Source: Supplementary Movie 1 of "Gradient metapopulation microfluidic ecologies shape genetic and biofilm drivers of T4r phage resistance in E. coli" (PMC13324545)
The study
The authors put a small population of motile E. coli into a microfabricated silicon landscape, expose it to a spatial gradient of the lytic bacteriophage T4r, and follow the growth and distribution of the bacteria over days.

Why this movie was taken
It is the full recording of one characteristic experiment. The device is an array of hexagonal microchambers joined by narrow corridors. About 10,000 E. coli AD62 cells were pipetted into the inlet hole at the centre. Green is eGFP made constitutively by the bacteria; the phage is not visible. LB medium flows in a side channel along the top, and LB with T4r (2 × 10^9 virus particles/ml) along the bottom, where the label "T4r" is printed. Nanoslits 100 nm deep link these channels to the outer chambers; they pass nutrients and phage but not cells. The phage gradient was set up for 20 h before inoculation. 30 °C, one image every 15 min, clock in hours printed top left. Scale bar 1 mm.

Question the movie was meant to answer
How are the bacteria distributed across the device over time in a phage gradient, and where and when, if at all, do they grow?

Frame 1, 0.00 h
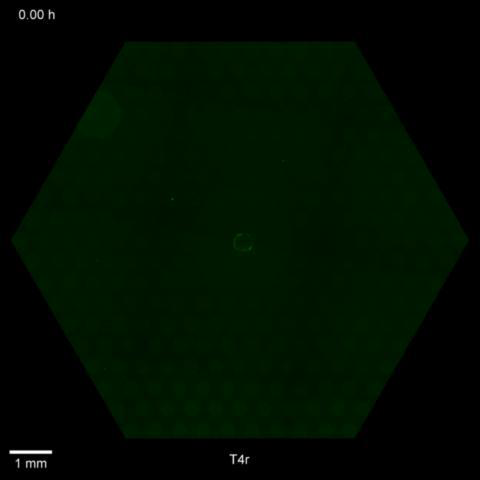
The system pits motile E. coli against a lytic phage in a landscape of small, connected habitats. The cells swim by rotating flagella and bias their runs up gradients of amino acids and oxygen, so feeding can itself create gradients that draw them outward through the corridors. T4r particles only diffuse: they adsorb to a cell, replicate and lyse it, releasing many progeny. The r mutation removes lysis inhibition, so infected cells burst promptly. The study's calculated phage profile for this experiment exceeds 10^8 along all three T4r-facing borders, up to both side corners, and falls about tenfold per 0.7 mm inward, to roughly 10^2-10^3 in the arena. The inlet thus starts almost free of phage, although infected cells could carry it farther by swimming before they burst. The experiment probes whether bacteria can colonise and grow along this gradient, and whether resistant mutants might arise; eGFP signal reports local bacterial density, not resistance.

At 0 h no population is established. A faint ring at the central inlet is probably inoculated cells at its rim, though light scattered by the hole's edge could contribute. Two isolated specks lie beyond the arena, on its LB-facing sides; they could be early arrivals or debris. The weak, broad haze, slightly stronger in the chambers nearest T4r, is probably medium or device background, as is the brighter patch on the upper-left border.

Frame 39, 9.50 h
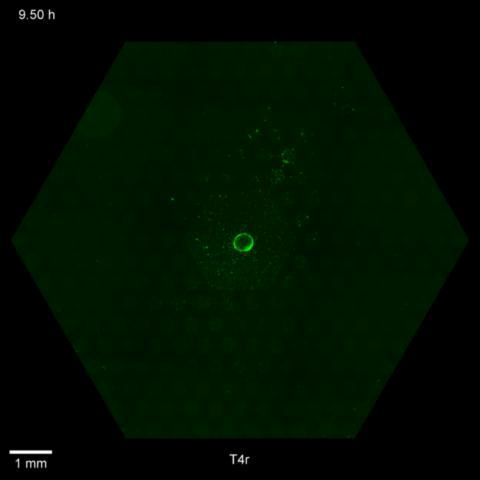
The bacteria have started to multiply and spread from the inlet, but the population is still sparse and patchy. The eGFP ring intensifies steadily through the interval, which supports cells accumulating at the hole's rim. From about 5 h, bright points multiply across the central arena, and by 8 h clusters stand out in the corridor-linked chambers beyond it. These points are probably clumps or surface-attached microcolonies, since freely swimming cells would give a smoother haze.

The brightest outlying clusters lie toward the phage-free LB side. One develops around a speck already there at 0 h, suggesting a few early arrivals seeded it. Chambers just beyond the arena toward T4r gain only faint signal. LB enters from both sides, so lysis of cells heading toward T4r could explain the bias, but chance seeding could too, and the calculated phage level in those chambers is still modest, about 10^4-10^5; no lysis is visible. Once detectable, eGFP in the leading chamber doubles about every hour from just before 8 h, a pace typical of ordinary growth at 30 °C. The slow appearance therefore probably reflects lag and few founders below the detection limit, rather than strongly restrained growth. The haze nearest T4r has faded, consistent with background.

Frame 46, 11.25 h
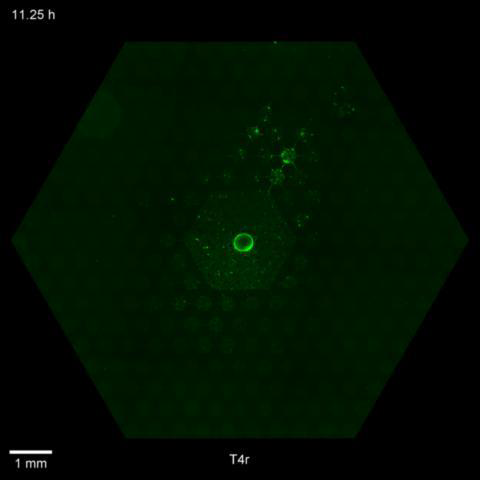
The bacteria have moved from patchy seeding into local growth and spread. In the two brightest chambers on the LB side, scattered points merge into nearly continuous eGFP signal, and the adjoining corridors light up as spokes, one of them reaching the arena. Cells are probably dividing inside these chambers and swimming or growing out through the corridors, although the frames cannot separate outflow from arrivals. Neighbouring clusters brighten more slowly.

In the arena, an even haze rises beneath the specks, strongest in the T4r-facing half, as expected if free-swimming cells are multiplying alongside clumps. Chambers beyond it toward T4r also gain signal, about three rows deep and, by my estimate, some 2 mm short of the phage-side edge. This weakens my suggestion that lysis caused the LB-side bias; uneven seeding now looks likelier. Effective phage doses may not have reached these chambers yet, or growth may be outpacing killing. No established patch is visibly lost, so lysis remains undetected.

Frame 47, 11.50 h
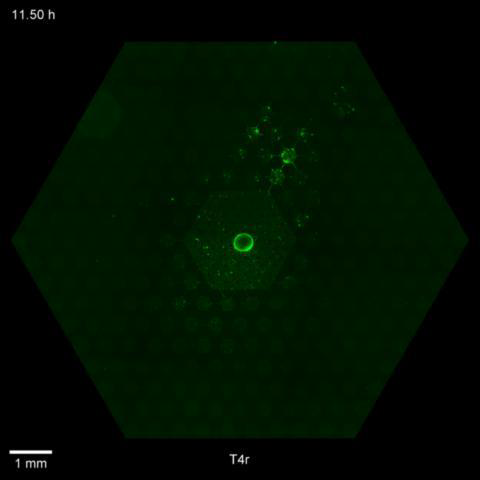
The bacteria keep the same distribution over these 15 minutes, with no new colonisation or loss, but they go on growing in place. eGFP in the two fastest-growing LB-side chambers rises by nearly a fifth, continuing the steady hour-by-hour trend before it. That matches cells doubling about once an hour, close to ordinary growth in LB at 30 °C, so neither nutrient shortage nor phage visibly restrains the bacteria there. The inlet ring and the hazy T4r-facing half of the arena rise by only 1-2%, so cells at the centre are adding eGFP more slowly.

The individual bright points hold their places. Swimming cells would cross a chamber in seconds to tens of seconds, so this supports attached microcolonies or clumps, with motile cells probably forming the haze around them.

The chambers toward T4r also keep their faint signal. However, a T4r infection cycle at this temperature probably outlasts this interval, so the stability says little about whether infection has begun there.

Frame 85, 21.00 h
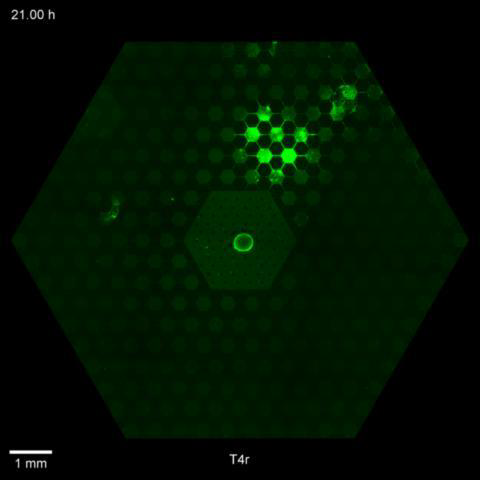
The population splits into two fates: LB-side patches grow dense while the clumps around the inlet and toward T4r disappear. In the LB-side cluster, the brightest chamber fills by about 15 h. Its neighbours follow one after another, with corridors lit between them, so dividing cells probably seed the next chambers. Separate patches also expand near the upper-right border, at the LB edge and left of the arena, and eGFP begins to appear on the upper-right border itself at about 20-21 h.

Meanwhile about two-thirds of the arena specks vanish between 11 and 14 h, leaving an even haze, and the inlet ring dims slightly. T4r-facing chambers lose most of their speckle and glow smoothly; that glow then stays level to 21 h rather than growing. Lysis by phage amplified in infected cells fits this best: burst cells would release stable eGFP, which escapes only slowly through the narrow corridors and could explain the faint, smooth glow in many outer chambers. Dispersal into swimming cells remains possible, though such cells should have kept multiplying. My earlier reading of the haze as mainly motile cells, and my downplaying of lysis, therefore need revising.

The dense patches could be resistant mutants or sensitive cells that phage has not yet overwhelmed; eGFP cannot tell which.

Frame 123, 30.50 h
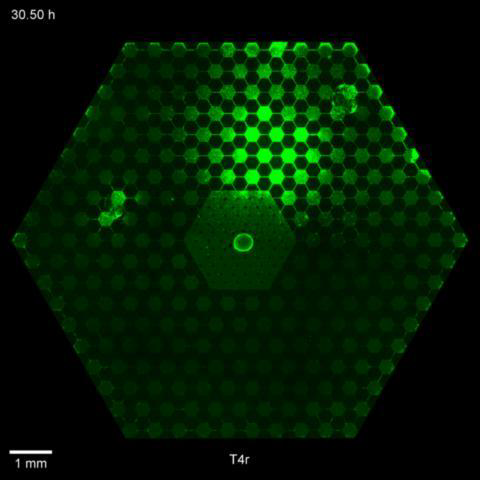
The bacteria now expand into mostly new territory along two routes. The LB-side cluster keeps filling chamber after chamber, reaches the LB edge and spills weakly into the arena, the only ground here that its clumps had lost.

A second, faster route opens along the outer border. From the upper-right border at 20-21 h, eGFP appears along the whole lower-right, T4r-fed border within about an hour, at 22.3-23.5 h. It crosses the bottom by about 26 h and climbs the left side by about 29.5 h, completing the ring. Speeds of 1.5 mm/h or more are too fast for growth alone, so motile cells probably follow nutrient or oxygen gradients and multiply at the edge; undetectably thin cells may already have been there. Bright eGFP hugs the outer walls beside LB and T4r alike, unlike freely diffusing protein.

On the T4r-fed right side this signal peaks at about 28 h and is smoothing and dimming by 30.5 h. Several hours of survival therefore do not show resistance: in other work, sensitive E. coli fronts crossed T4-rich ground by outrunning the spread of infection (PMC12873837).

Interior chambers toward T4r stay dim, probably because cells further in exhaust nutrients or face phage. The patch near the upper-right border hollows and dims while its neighbours thrive, perhaps sensitive cells lysing, although starvation or dispersal could also explain it.

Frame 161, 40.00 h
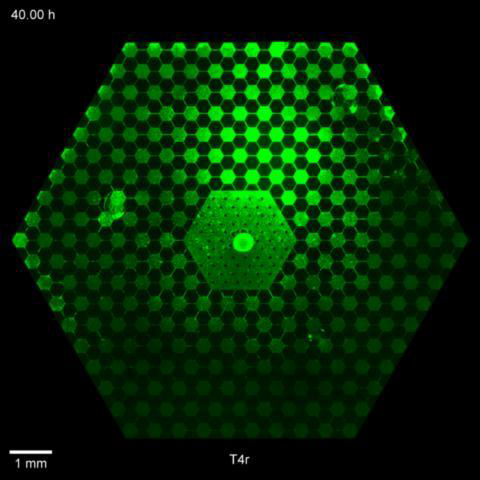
The bacteria now reveal two outcomes: one population advances toward T4r while another collapses. The dense LB-side population spreads across the arena from its LB-facing edge at about 0.3 mm/h, fills the inlet, then lights up corridors and chambers about four rows beyond by 40 h. It crosses ground cleared earlier, so motile, dividing and possibly resistant descendants could explain it. Sensitive cells outrunning phage, as reported for T4 elsewhere (PMC12873837), remain an alternative. The inlet may look especially bright because a deeper hole holds more cells in the light path. A small bright focus also appears on the T4r side from about 34 h.

Along the outer border, cells thrive on the LB-facing left side, and the T4r-fed border just beyond the left corner keeps brightening too. On the right, however, cells empty from the corner and the loss creeps toward LB, also at about 0.3 mm/h. The T4r-fed lower-right and bottom edges fade to a smooth glow. LB still feeds these chambers, so starvation is less likely than delayed lysis, with phage passing from cell to cell and freed eGFP remaining. The border cells' hours of survival beside T4r were therefore no proof of resistance.

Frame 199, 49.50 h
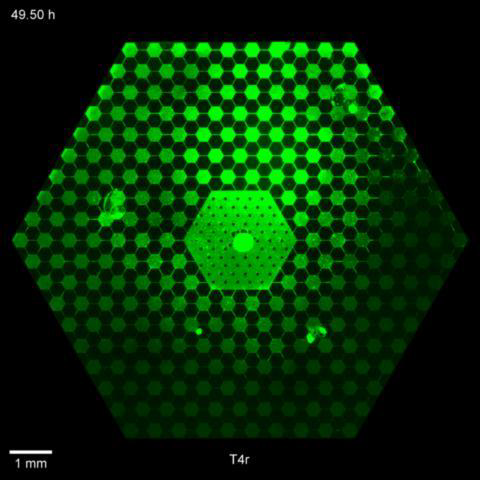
The surviving bacteria are now mainly filling in ground they already hold, while their front toward T4r slows. The arena brightens from its LB side until its specks merge into an almost even lawn, and interior chambers to its left fill progressively. Yet the lit corridors beyond the arena gain only about one row in 9.5 h. Growth within a phage-exposed zone still favours resistance, and dense cells upstream probably take most of the LB-side nutrients and oxygen.

Two compact foci on the T4r side enlarge in place, one newly visible from about 43 h. They are probably attached, resistant microcolonies, perhaps of less motile cells.

On the left border toward T4r, the textured cell signal turns smooth by about 45 h, consistent with the delayed lysis seen earlier on the right. The right corner's glow dims further, as expected if freed eGFP diffuses away. By 48 h, thin signal returns to the right-border corridors, probably survivors recolonising emptied habitat.

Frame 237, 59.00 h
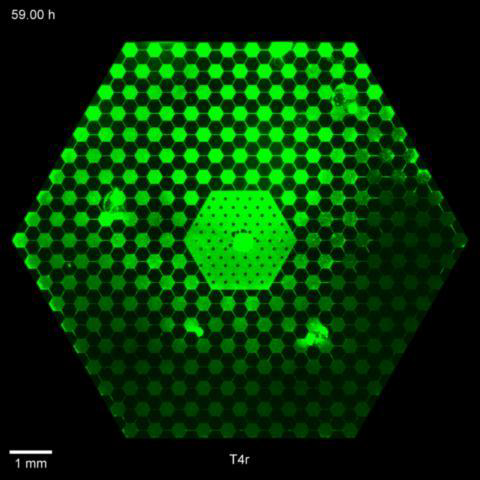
The bacteria now mount a second advance along the outer border, retaking ground where phage had probably killed the first wave. From the LB-facing left side, eGFP in the border chambers brightens past the left corner from about 51 h. Wall-hugging patches also appear in the T4r-side corner at 53-54 h and along much of the T4r-fed bottom edge by 54-56 h, before the middle of the left border has filled. The border is thus retaken from several places, not by one continuous front. Thinly spread chemotactic cells or survivors probably multiply wherever nutrients enter through the nanoslits. Resistant descendants would explain this return, but the first border wave also survived for hours before collapsing, so persistence is the test. On the right, border chambers refill more slowly while chambers inward stay dim or fade, perhaps because edge cells intercept nutrients.

The LB-side left half brightens toward a uniform density, as does the arena, yet the front beyond it toward T4r barely advances.

The two T4r-side foci expand across the solid ground between chambers. My suggestion of less motile microcolonies now looks incomplete: cells may be growing in gaps where the lid seals poorly.

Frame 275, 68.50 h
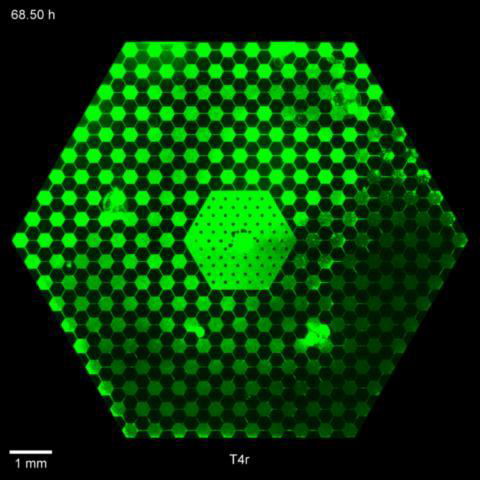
The bacteria are consolidating on the left while losing ground on the right and around their oldest dense patch, so recolonisation is not simply spreading. Down the left border to the T4r-side corner, thin wall-hugging signal thickens until the chambers fill from their outer sides inward, as expected if cells grow on nutrients entering through the nanoslits. The first wave here also brightened for about 12 h before collapsing, so duration alone proves little; this wave, however, becomes roughly four times brighter than that peak beside the phage source, which strengthens the case for resistance. Chambers inward also brighten, probably from arriving cells and local growth, though leaked eGFP may contribute.

From about 60 h, LB-side chambers above the oldest dense patch begin to dim, and its left flank follows from about 65 h, losing roughly a fifth of the signal; the patch's core is too bright to judge. From about 62-63 h, the arena's right corner dims and the loss widens into its T4r-facing side, while adjoining chambers shift from even signal to sparse clumps. Lysis of still-sensitive cells or by phage variants could explain the arena loss. The LB-side loss lies where the calculated phage supply is lowest, so starvation, dispersal or phage spread by cells are as likely there. My picture of a uniformly filling, probably resistant arena therefore looks too simple. Right-border chambers refill as clumps toward the corner.

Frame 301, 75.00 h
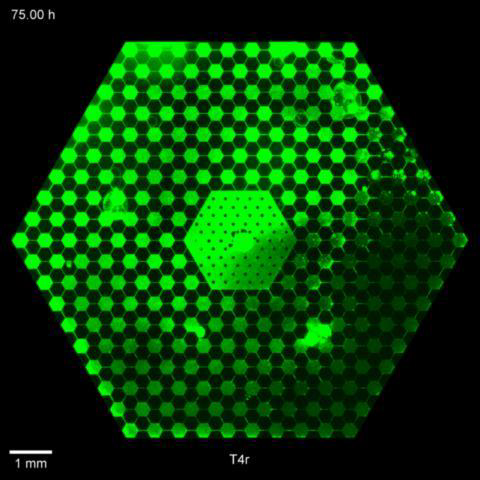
The bacteria are now moving in opposite directions on the two sides of the device. On the left, border chambers fill down to the T4r-side corner, eGFP extends along the outer wall beside the phage supply, and chambers inward brighten steadily. Continued growth here further favours resistant descendants, although some of the smooth inner glow may be leaked eGFP.

Meanwhile the loss crosses the arena diagonally, from its right corner into the T4r-facing half, its edge advancing at no more than about 0.1 mm/h, and adjoining chambers toward T4r dim too. Behind the edge about a third of the signal has gone, with nearly half of that loss in the last two hours. That slow, advancing edge resembles an expanding plaque in a lawn of still-sensitive cells. Because eGFP is stable, starvation alone would not readily erase it; that makes lysis likelier, though cells could also be leaving.

In those same last two hours, cells near the right border lose their even haze and leave compact clumps; the T4r-side foci persist. In other work, LPS-truncated mutants resistant to a different phage clumped when grown at 37 °C but not at 30 °C (PMC12915345), so clumping cannot be taken as a sign of resistance here. Clumps could instead form in response to phage and shelter their inner cells.

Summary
Motile E. coli multiply, swim through corridors and probably follow nutrient gradients, while T4r diffuses in from the lower borders, infects sensitive cells and amplifies by lysing them. Few cells are detectable at 0 h. By 11.5 h the bacteria form growing patches, densest on the LB side and doubling there about hourly, with weaker signal in the arena and toward T4r. Between about 11 and 16 h most arena and T4r-side specks give way to smooth, level eGFP, probably through lysis, while the LB-side patch spreads. Cells ring nearly the whole border by 30.5 h, then collapse on the right and along the bottom by 40 h, and beyond the left corner by about 45-50 h. Meanwhile the LB-side population re-enters the arena and fills it by about 50-59 h. A second wave retakes the left and bottom borders from 51-56 h and grows dense beside T4r by 75 h, suggesting resistant descendants. From about 60 h, however, chambers around the oldest dense patch dim by roughly a fifth, and from 62 h a slow loss front crosses the arena from the right, so some bacteria apparently remain vulnerable.

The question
The movie answers where and when bacteria grow clearly, but why only partly. Growth starts patchily by 9.5-11.5 h, becomes dense on the LB side (21-30.5 h), then extends through the arena and left half (40-59 h). By 75 h bacteria also grow along the left border to the T4r-side corner and beside the phage supply. The right and lower-right interior stays sparse although the calculated phage profile is left-right symmetric, so distribution follows local history as well as the imposed gradient. Frames at 11.5, 30.5, 59 and 75 h show this best. Phage and resistance are not visible, smooth glow may be leaked eGFP, the densest regions saturate, and there is only one device without a phage-free control.

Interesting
1. The arena's late loss front moves at no more than about 0.1 mm/h through an established lawn, removing about a third of the signal. It could be a plaque formed by phage variants that overcome resistance, or by phage reaching sensitive cells. I am moderately confident of lysis, but not of variants. Sample both sides of the front, then cross-test and sequence cells and phage.

2. Bacteria near the right border persist as compact clumps where smooth populations disappear. A mutant strain in a companion recording also clumped transiently on the phage-rich side, so phage may provoke clumping. LPS mutants selected by another phage did not autoaggregate at 30 °C (PMC12915345), so resistance is not implied. The clumping is clear, its cause uncertain. Regrow dispersed clump cells without phage, then test T4r adsorption and heritable resistance.

3. The first border wave lives for hours beside T4r before collapsing, whereas the second grows several times denser on the left. Sensitive chemotactic fronts can cross T4-rich ground by outrunning infection (PMC12873837), so perhaps the first wave outran phage and stalled at the wall, leaving resistant cells to inherit the nutrient-fed edge. I am fairly confident of the sequence, less of the mechanism. Sample both waves for resistance, label phage, and repeat with non-chemotactic mutants and a phage-free control.

